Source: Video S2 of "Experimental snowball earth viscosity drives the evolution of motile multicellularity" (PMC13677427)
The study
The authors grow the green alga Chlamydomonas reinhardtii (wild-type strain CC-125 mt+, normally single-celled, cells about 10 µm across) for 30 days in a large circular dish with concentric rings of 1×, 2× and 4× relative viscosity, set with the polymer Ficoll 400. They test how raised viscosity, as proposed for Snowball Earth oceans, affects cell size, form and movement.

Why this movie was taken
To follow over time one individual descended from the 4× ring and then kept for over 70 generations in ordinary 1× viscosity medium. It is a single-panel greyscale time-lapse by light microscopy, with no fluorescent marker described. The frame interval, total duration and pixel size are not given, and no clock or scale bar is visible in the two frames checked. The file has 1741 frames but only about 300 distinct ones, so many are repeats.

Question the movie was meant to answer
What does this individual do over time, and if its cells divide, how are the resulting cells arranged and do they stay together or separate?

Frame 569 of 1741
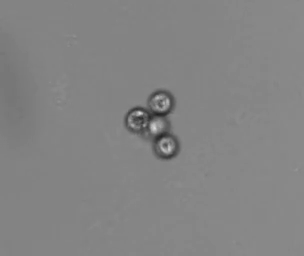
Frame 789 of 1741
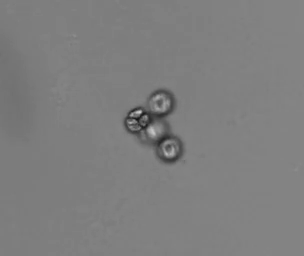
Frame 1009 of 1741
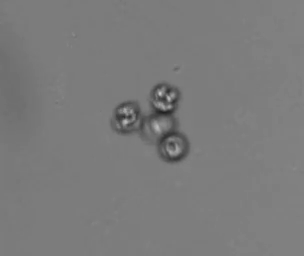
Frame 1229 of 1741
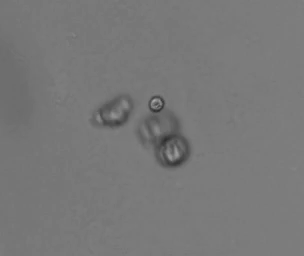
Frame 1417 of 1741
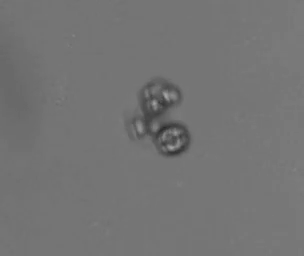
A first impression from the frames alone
The whole cluster reorganises when the upper packet opens. Seen: at 1042 the upper packet is intact, the flank packet touches the central body, and the lower cell shows a dark-centred ring. By 1092 the upper packet is reduced to one elongated body, a gap has opened beside the flank packet, the central body looks larger and lobed, and the lower cell shows bars instead of a ring. My notes treated these as separate events. Established: hatching enzyme is secreted and can digest mother walls. Inference: one hatching event may have weakened neighbouring walls or a shared tether, or the upper packet may have been a mechanical link whose loss let the rest roll. The first reading would make sister packets influence each other's release in a cluster. A simple roll of the group out of the focal plane is the main rival.

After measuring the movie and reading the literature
Neighbours roll as one algal packet starts opening
In one cluster of algae, the neighbours of a daughter packet shifted and rolled in the same time-lapse image in which the packet first bulged, but none of the three neighbours opened in response within the window examined.

What the claim would need is missing: no z-stack, wall stain, enzyme inhibitor or second cluster. This is one cluster and one opening of the upper packet.

The reader saw four positions change between frames 1042 and 1092 and asked whether one hatching loosens its neighbours. The first half is partly right; the second is not supported.

A new image arrives about every nine file frames. Nothing moves through 1045. At 1048, in one acquisition, all four positions change: the upper packet bulges, the central body dims and becomes lobed, the lower cell slides about 3 px with altered texture, and the flank shifts about 1 px. Background and the lower rim do not change, so this is real movement, most simply a roll. Other items come later: daughters leave at 1057-1078, the lower cell's bars strengthen after 1105 and later revert, and the flank is clear of the centre only at about 1153-1162.

Is 1048 special? As a jolt, no: steps at 526 and 607, before visible division, are at least as coincident. But a later test went against reading openings as just any jolt. Neighbours move more at three opening episodes than in shifted controls (p=0.009; 1048 alone p=0.028). These windows were chosen after viewing and opening bodies may enter neighbours' windows. While daughters actually leave, there is no excess (p=0.69), which speaks against loss of a link as the cause.

Upper, central and lower positions covary through the record while the flank hardly does. I infer a chain of touching cells pushed by the opening packet. One result does not fit: at the lower packet's opening near 1726 a separated colony also jumped.

Influence on release: 0 of 3 neighbours opened promptly. The flank had been rearranging since 955-991; the central body opened near 1336 and the lower near 1726. A slow enzyme effect remains untested.

The source paper presents this video as a multicellular life cycle; in the passages read it does not discuss jolts or release order. The Figure 5 image and supplements could not be opened. Wall digestion by secreted enzymes is known, and trans-activity of neighbours' sporangin is already suggested, as is multicelled propagule release. What is left is a small mechanical detail of hatching in one cluster.

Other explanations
1. Enzyme from the upper packet weakened neighbouring walls (about 6%). Needs an inhibitor or wall stain; cannot be run. For: trans action of neighbours' sporangin vesicles is proposed in print (PMC5607191); openings coincide with neighbour change. Against: 0 of 3 neighbours opened promptly. The flank was already rearranging at 955-991; the central body opened at about 1336 and the lower at about 1726, roughly 30 and 75 acquisitions later. A slow effect is not excluded.

2. Loss of a mechanical link let the rest roll (about 10%). For: coupling. Against: the roll comes with the first bulge, before daughters leave, and departure itself brings no excess movement (p=0.69).

3. Chance: an ordinary jolt in the same interval, possibly itself tipping the packet open (about 12%). For: jolts recur. Against: post hoc excess at openings.

4. Whole-field focus or stage shift (about 2%). Against: background and rim unchanged.

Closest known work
Nearest, PMC5607191 (opened): FAP265 mutant; late hatching may come from mechanical disruption of the wall or trans-activity of sporangin vesicles from neighbours. Same idea; differs as a population-level suggestion without time-lapse of touching packets. Left as new: only that, in one cluster, touching neighbours move in the acquisition where a packet first bulges.

PMC11638089 (opened): commentary on Kim et al. 2024, secreted MMPs and VLE1 degrade the parental wall; no neighbour effect. Primary paper not available.

PMC6382799 (opened): evolved multicellular C. reinhardtii, 72-h time-lapse every 30 min, clusters release single- or multi-celled propagules; neighbour displacement not mentioned in the passages read.

A search for coordinated hatching in algal clusters gave nothing closer.

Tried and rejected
Global drift or focus: rejected. 1048 as unique: rejected by ranking. My own view that openings are no different from other jolts: weakened by a check and withdrawn. Chain release: not seen. Packet area and axes merge neighbours; early corridor values (before 982) fail because the flank overlapped the strip; circle-fit readings scatter 1-2 px at 1042-1045 though the image is static, so the 3 px shift is from patch matching.

